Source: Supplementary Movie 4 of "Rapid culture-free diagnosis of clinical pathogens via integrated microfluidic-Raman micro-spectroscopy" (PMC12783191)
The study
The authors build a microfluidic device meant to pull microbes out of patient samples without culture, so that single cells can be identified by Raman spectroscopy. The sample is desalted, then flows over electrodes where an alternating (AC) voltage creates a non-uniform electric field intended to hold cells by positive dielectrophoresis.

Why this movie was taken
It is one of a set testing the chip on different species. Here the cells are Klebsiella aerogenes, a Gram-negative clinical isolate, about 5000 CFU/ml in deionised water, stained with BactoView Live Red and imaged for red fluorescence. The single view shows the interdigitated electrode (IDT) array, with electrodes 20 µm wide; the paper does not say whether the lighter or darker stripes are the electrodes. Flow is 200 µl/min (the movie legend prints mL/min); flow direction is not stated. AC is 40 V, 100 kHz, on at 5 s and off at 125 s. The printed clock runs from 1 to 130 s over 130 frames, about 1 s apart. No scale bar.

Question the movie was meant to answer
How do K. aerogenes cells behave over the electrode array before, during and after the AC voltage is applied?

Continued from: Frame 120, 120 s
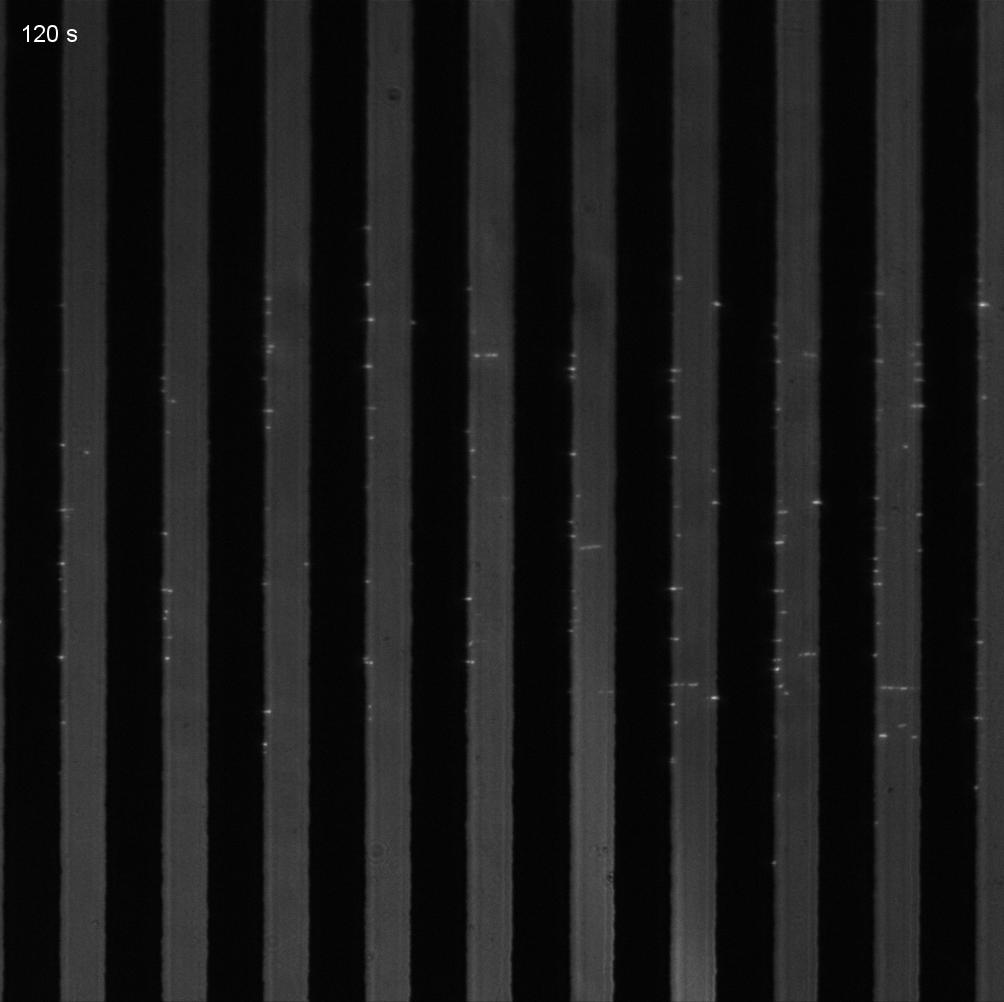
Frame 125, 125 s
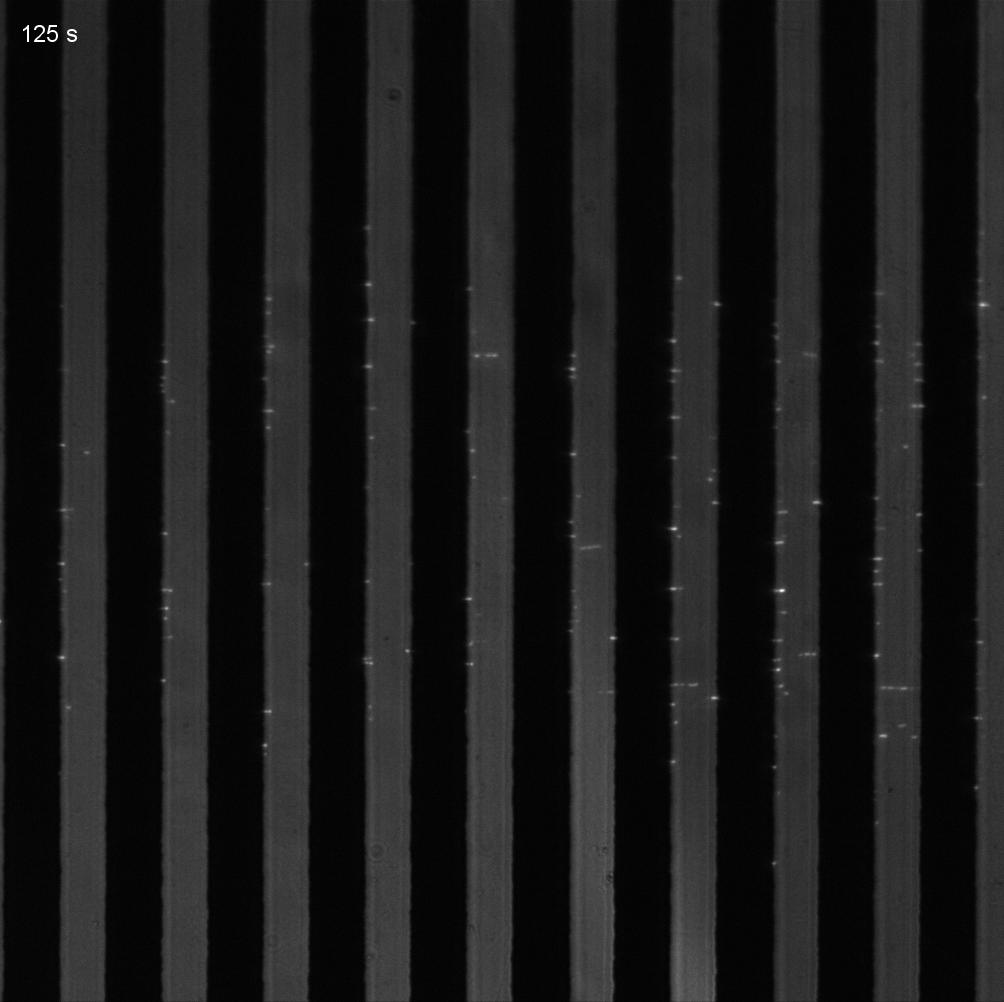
The AC field is still catching *K. aerogenes* right up to its scheduled switch-off, and new capture outpaces loss. A bright cell stops on an upstream favoured border by 123 s, and other bodies appear along favoured borders. At 125 s one held body on an upstream stripe suddenly brightens about threefold, probably because another cell joins it. Total numbers rise from about 160 to roughly 175, somewhat faster than before, so the array as a whole shows no sign of being full.

Sparse borders on three stripes also gain cells between 122 and 124 s, and these are still there at 125 s. A few favoured-border cells seem to shift several micrometres along their stripes, again suggesting weaker restraint in that direction.

No collective release is visible yet. The rows and the upstream sparse-border cluster remain, so this frame is probably the last with the field acting, or too early for drag to have cleared the cells. It gives the baseline for separating field trapping from adhesion.

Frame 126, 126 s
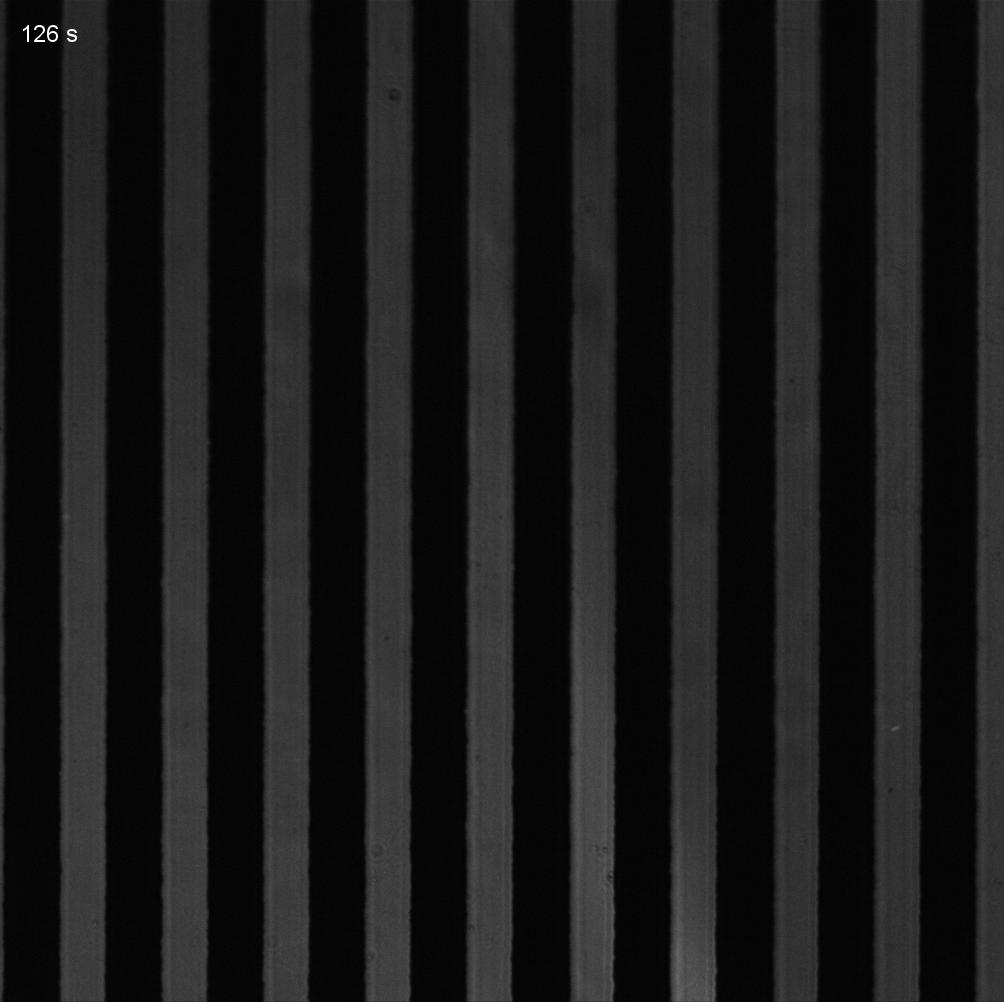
Nearly all the captured *K. aerogenes* lose their hold together: of roughly 175 bodies at 125 s, only one distinct body remains a second later. This simultaneous loss at the scheduled switch-off, with background brightness almost unchanged, points to field removal rather than bleaching or gradual detachment. Without the field, the cells' induced dipoles should collapse almost at once, leaving drag to sweep them away. Departing cells are not resolved, probably because they move too fast or have already left view.

The upstream sparse-border cluster and the rows vanish too, so the field, not lasting adhesion, held them. That also corrects my suggestion that bodies stalled on stripe faces were adhering: nearly all of those go as well.

The exception, lying on an upstream stripe's face since about 102 s, shifts about 3 µm toward the favoured border, the proposed downstream direction, and tilts farther from the field axis. Both fit a lightly stuck body that was dragged and no longer aligned by the field. A faint point elsewhere may be the one present at the start. Release says nothing about viability.

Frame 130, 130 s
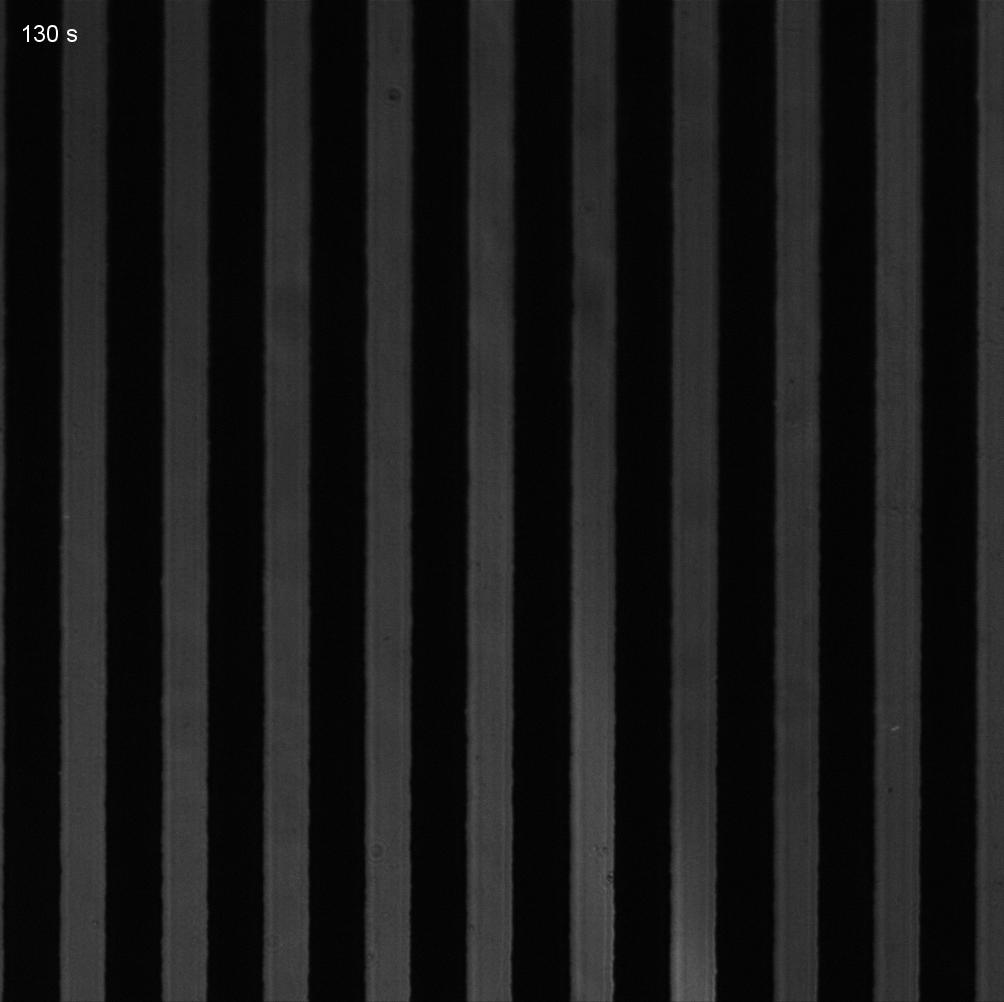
Without the field, the array holds almost no *K. aerogenes*: no distinct new cell settles on any border or stripe face through 130 s. While the AC was on, the array gained about 1.4 bodies per second on average, so five or six would have been expected here if capture had continued. If flow and cell supply are unchanged, passing cells now lack the dielectrophoretic pull that stopped them. This strengthens the brief pre-voltage control, though the interval is short and cells in transit remain unresolved.

The single body left after release stays in place on its upstream stripe for these 4 s and keeps its new tilt. It shifted once as the field collapsed and is now probably held by surface adhesion. With only about one in 175 bodies retained, capture was almost fully reversible in this view. Capture efficiency and the released cells' viability remain unknown.

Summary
*Klebsiella aerogenes* cells carry mobile ions in and around a thin insulating membrane, so in deionised water they are probably more polarisable than the medium. An AC field should then pull them toward the steepest gradients at electrode edges. At 1 s, without voltage, the array holds no distinct cell apart from one faint point.

After switch-on at 5 s, cells stop mostly singly along stripe borders, from about 14 at 18 s to 70 at 52 s, 120 at 86 s and 175 at 125 s, a nearly steady 1.4 per second. They favour one border of each lighter stripe, probably the downstream one. Most stay, but some slip off and are recaptured on the next edge, nearly always in the same direction, suggesting that drag competes with the field. Much of this exchange comes in bursts, the largest at 108 to 109 s. From about 61 s, rows lengthen across stripes, probably as dipoles attract.

By 126 s nearly all have gone together. One body remains through 130 s, and no new cell settles.

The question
Before the voltage, cells do not accumulate; during it, they collect at stripe borders, with local exchange and row formation; after it, nearly all leave within about 1 s. The movie answers this clearly for captured cells. The frames at 1, 52, 86 and 125 s show loading, and those at 125, 126 and 130 s show release. Timing, edge position and reversibility strongly support positive dielectrophoresis over lasting adhesion.

It answers only partly for passing cells. Transit is unresolved, the voltage-free controls last only seconds, and capture efficiency, species identity and viability are not measured; flow direction is inferred from handoffs. The total does not saturate, but the two favoured borders farthest upstream level off near 30 bodies after about 69 s while downstream ones keep filling.

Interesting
Weakly held cells on separate stripes let go in the same second (18 to 19, 61, 73 to 74 and 108 to 109 s). The shared timing is clear; the cause, perhaps unsteady flow or a lapse in voltage, is a guess. A larger burst occurs near 99 to 100 s in the companion *K. pneumoniae* movie. Recording pump pressure and electrode voltage alongside would separate these.

Cells form rows across stripes (86 and 125 s), possibly end-to-end chains of polarised rods that could complicate single-cell Raman. Modelling predicts that a chain of spheres is stable parallel to the field (PMC6187656). I am fairly confident of the rows, less of the mechanism. Higher magnification, varied cell density and dispersal on switch-off would test it.

Holding differs between cells: some sparse-border cells slip away within seconds, while several in an upstream cluster last over 60 s, one nearly 100 s, until switch-off. Membrane integrity, envelope charge, size or local field could explain this. Stepping voltage down at fixed flow, with viability dye and beads as control, would separate them.

One body in about 175 remains after release, perhaps an unusually adhesive cell or debris. One example gives low confidence; repeated cycles, passivated surfaces and Raman of retained bodies would help.

